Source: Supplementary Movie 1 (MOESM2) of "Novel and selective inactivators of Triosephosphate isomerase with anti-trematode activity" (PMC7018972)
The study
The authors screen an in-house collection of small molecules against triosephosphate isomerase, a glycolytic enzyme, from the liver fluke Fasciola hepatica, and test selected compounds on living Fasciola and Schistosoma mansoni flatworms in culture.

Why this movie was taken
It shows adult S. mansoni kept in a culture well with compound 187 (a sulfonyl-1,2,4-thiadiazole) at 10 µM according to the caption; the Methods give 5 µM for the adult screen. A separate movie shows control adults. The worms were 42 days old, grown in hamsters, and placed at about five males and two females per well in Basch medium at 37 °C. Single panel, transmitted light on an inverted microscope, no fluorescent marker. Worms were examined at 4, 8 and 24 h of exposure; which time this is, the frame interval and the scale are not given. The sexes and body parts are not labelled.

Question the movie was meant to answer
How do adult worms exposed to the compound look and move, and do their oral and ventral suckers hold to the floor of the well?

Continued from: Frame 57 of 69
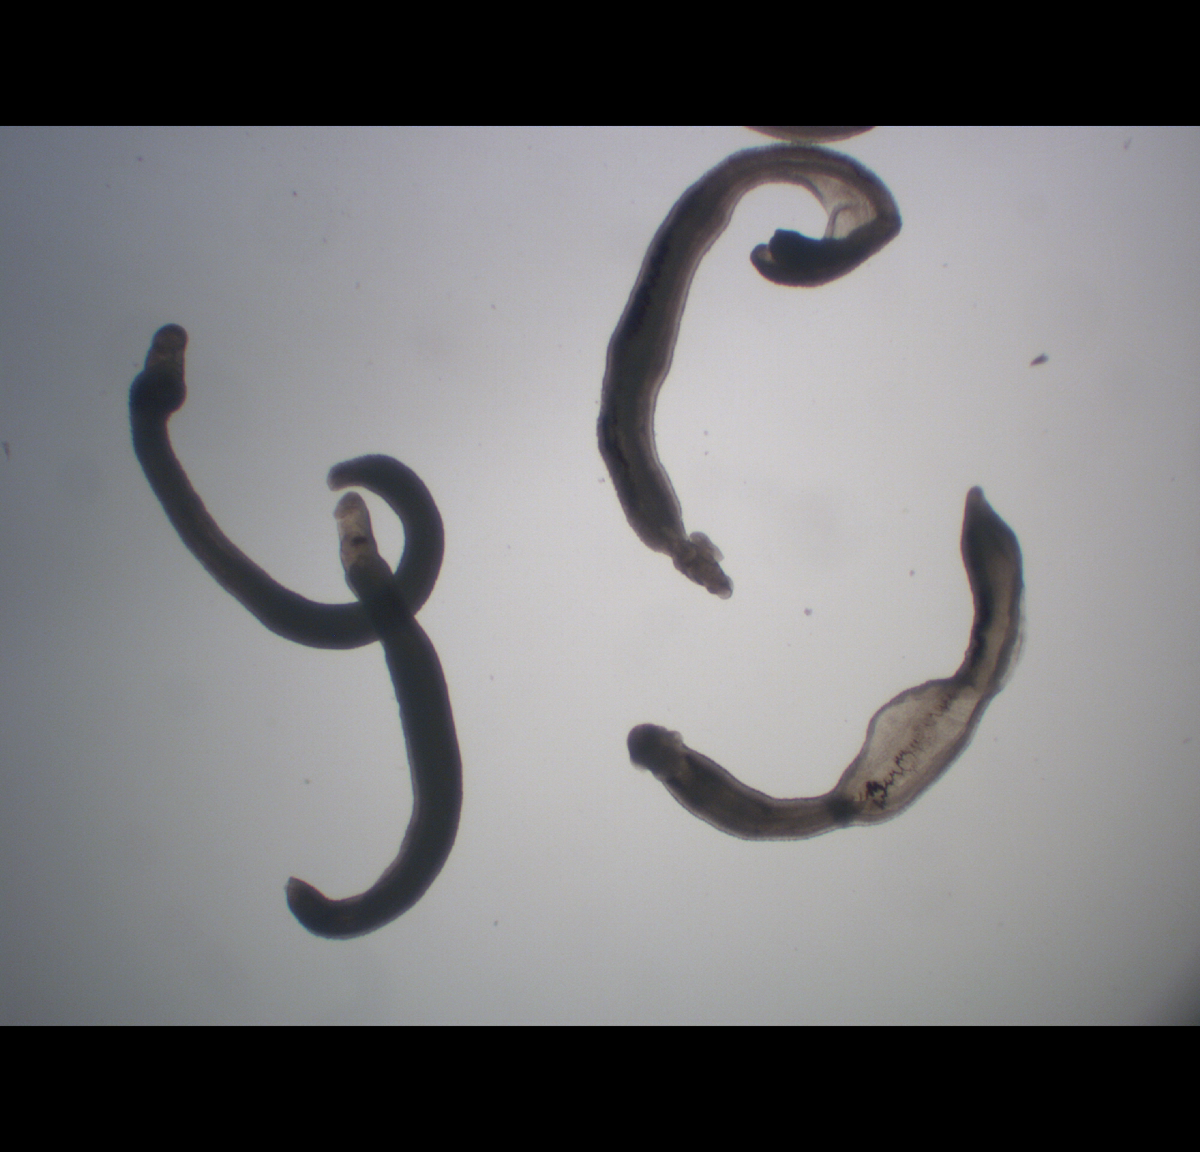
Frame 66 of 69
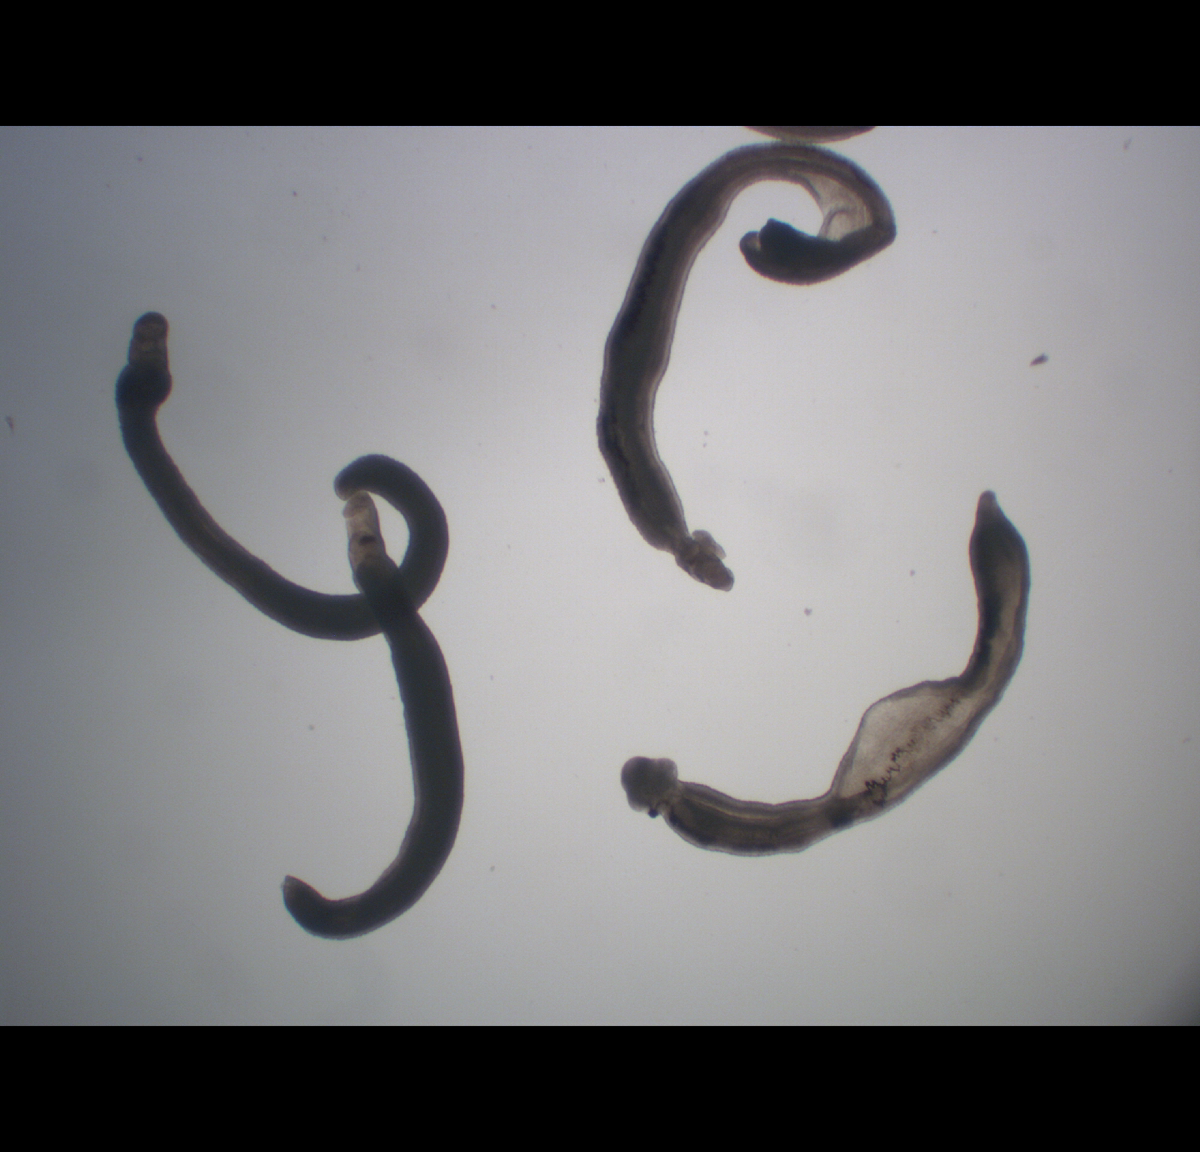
The lower partly unrolled male releases its third flexion and apparently rolls about its long axis, so unequal muscle shortening can turn the body as well as bend it. Its knobbed end moves outward first; the probable tail finishes a small inward movement, then reopens late. The translucent rim near the tail fades as the knob turns to show two lobes, a narrow neck and a small dark projection. A rim that comes and goes supports a body-wall fold over progressive tegument loosening. The lobes may be suckers, but they turn freely and show no grip. The constriction looks broader and less pinched, so the earlier claim of unbroken tightness now depends partly on viewing angle.

The upper male completes its flexion early, with the folded end and lumpy end both moving inward, then abruptly gives back part of it in one step and slowly tucks in again. Its muscle thus relaxes partly and recontracts rather than holding one posture. The rolled male with the curled rear keeps swinging its forebody outward and lengthens it slightly, while that rear curls tighter; its partner in the overlap tilts only slightly, perhaps passively. No worm attaches or crawls.

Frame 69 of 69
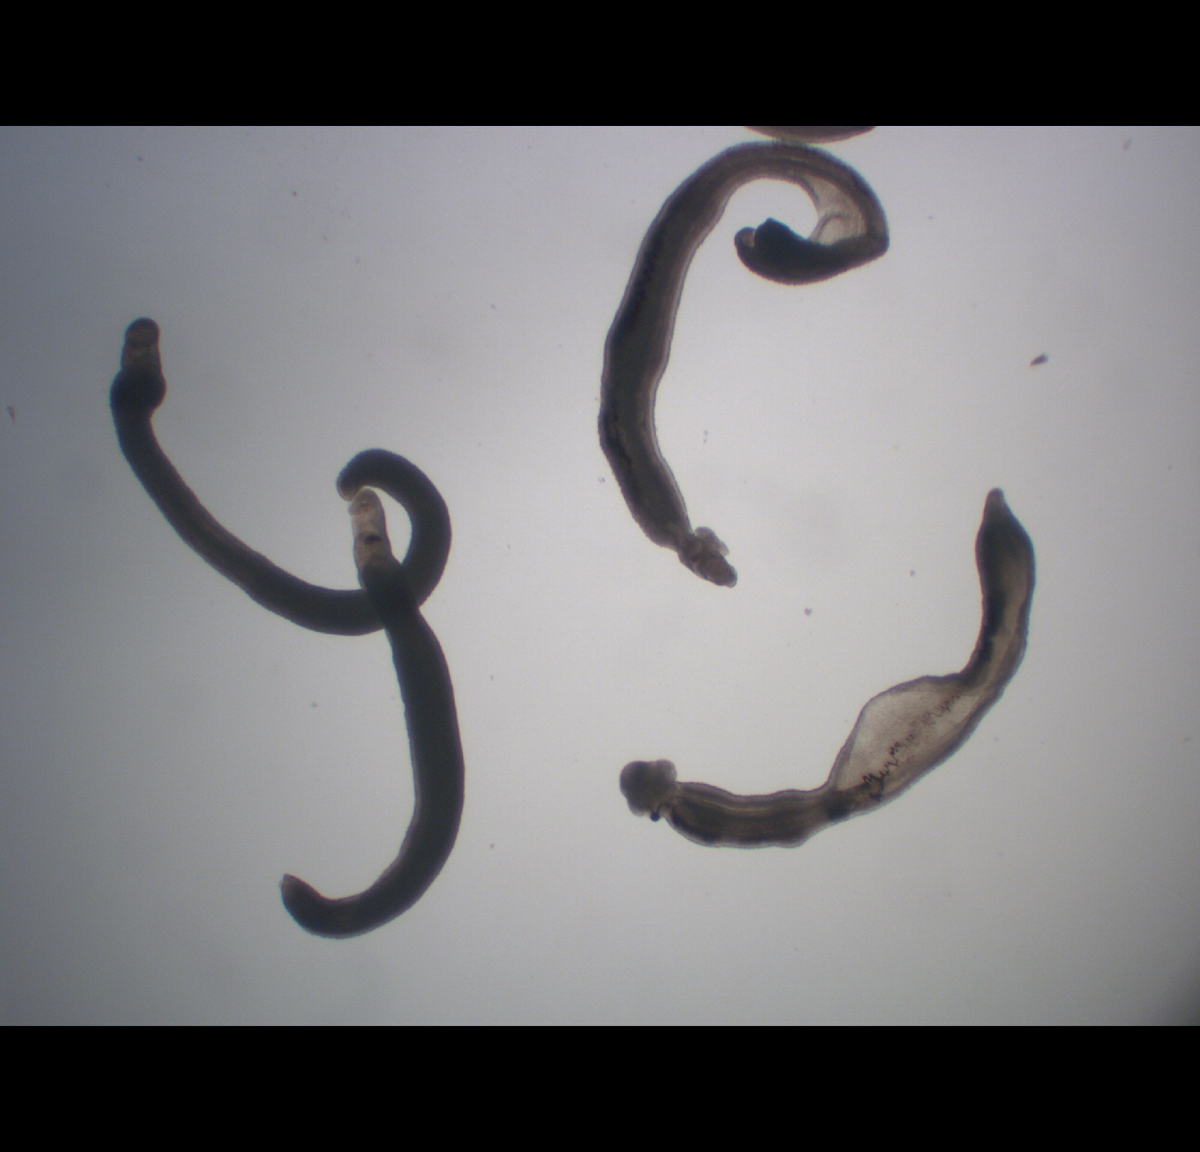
The lower partly unrolled male is still releasing its third flexion, probably as inner longitudinal fibres relax and recoil or opposing muscle straightens the body. Its probable tail moves steadily outward and the trunk between knob and constriction flattens, while the two-lobed end stays almost in place. That stillness is not evidence of grip, because the same end swept freely earlier. The constriction sits exactly where the rolled trunk meets the opened region, so the edge of the partly open gynecophoric canal may explain it as well as the sustained contraction I favoured earlier.

The rolled male with the curled rear continues its outward forebody swing. The forebody overlapping that rear tilts slightly as the rear shifts, possibly pushed by it. The upper male's folded end tucks in a little further.

Across the movie, neuromuscular activity persists as slow, unsynchronised bending with no visible sucker hold or crawling. In the study's control movie, worms move far more from frame to frame, stretch long, clear forebodies and can keep the front fixed while the rest of the body sweeps. Impaired attachment and locomotion therefore fit these worms, and glycolytic failure remains only one possible cause.

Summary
Adult schistosomes move by pitting longitudinal against circular body-wall muscle, and crawl when suckers anchor the front so that the trunk can be pulled after it. Here four worms, probably all males and none clearly paired, kept the contractile part but showed no crawling. Times are frame numbers only, since the interval is unknown. The lower partly unrolled male flexed until 18, reopened by 25, flexed again by about 36 and held to 40, released by 50, flexed its tail side by 57, then released and rolled from 57 to 69. The upper one first opened (1–13), closed to 19, opened again to 25, twisted its folded end (25–40), flexed and released around 42, then tucked in with a partial release at 62. The rolled male with the curled rear retracted its forebody by frame 14, extended it by 25, swept it toward the rear by 40, then away until 69, shortening it again by 57. The fourth stayed nearly still. The dark constriction I first read as sustained contraction may instead be the edge of an opened gynecophoric canal, or gut contents packed where the gut branches join. Neuromuscular function persisted, slow and unsynchronised between worms.

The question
Largely, yes. The worms look grossly intact and are alive, but move by slow bending in place, and two are partly unrolled (frames 1–69). No sucker hold is visible. Free sweeps of front ends argue against grip during those moves: the rolled male's pale forebody between frames 21, 40 and 69, the upper male's lumpy end between 21 and 50, and the lower male's knob between 40 and 50, if the knob is anterior. The lumpy end very probably is, since its side flap lies where the ventral sucker sits in control worms. Attachment of the fourth, almost still worm is not resolved, and viewing from one plane cannot show contact with the floor directly.

The control movie differs strongly. From one frame to the next, change covers about 55% of the worms' area, against about 7% here; even three frames here add up to only about 22%. The control forebodies are clear and can extend to roughly twice the length of the rolled male's here, and one keeps the base of its forebody, where the ventral sucker lies, almost fixed for some 17 frames while its mouth end and tail sweep widely. That is the anchored behaviour missing here. Neither movie states its frame interval, each shows one field, and the dose is given as both 5 and 10 µM, so the comparison supports impaired movement and attachment but gives no rate, and it cannot show that triosephosphate isomerase was involved.

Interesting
First, two males lie open along part of the body while two stay tightly rolled; neither of the two fully visible control worms shows such a patch. This could mean uneven loss of the muscle tone that closes the gynecophoric canal, or ordinary variation. The difference is clear; its cause is not. Blinded scoring of canal opening across doses and controls, with phalloidin staining of muscle, would test it.

Second, the lower male's probable gut line keeps the same pattern of clump, zigzag and loop from frame 1 to 69 while the body bends and rolls around it. The gut contents were therefore not visibly moved along, which could mean weak gut-wall contraction or only a short film. I am fairly sure of the stillness and unsure of the cause. Longer recordings of treated and control worms at higher magnification would separate these.

Third, that male's tail side turned by some 13–19° while the opened region turned by only 2–7° (50–57), suggesting segment-level motor control or a mechanical hinge at the canal edge. Confidence in the cause is low. Tracking midline curvature in open and closed worms, with serotonin stimulation, could distinguish these.

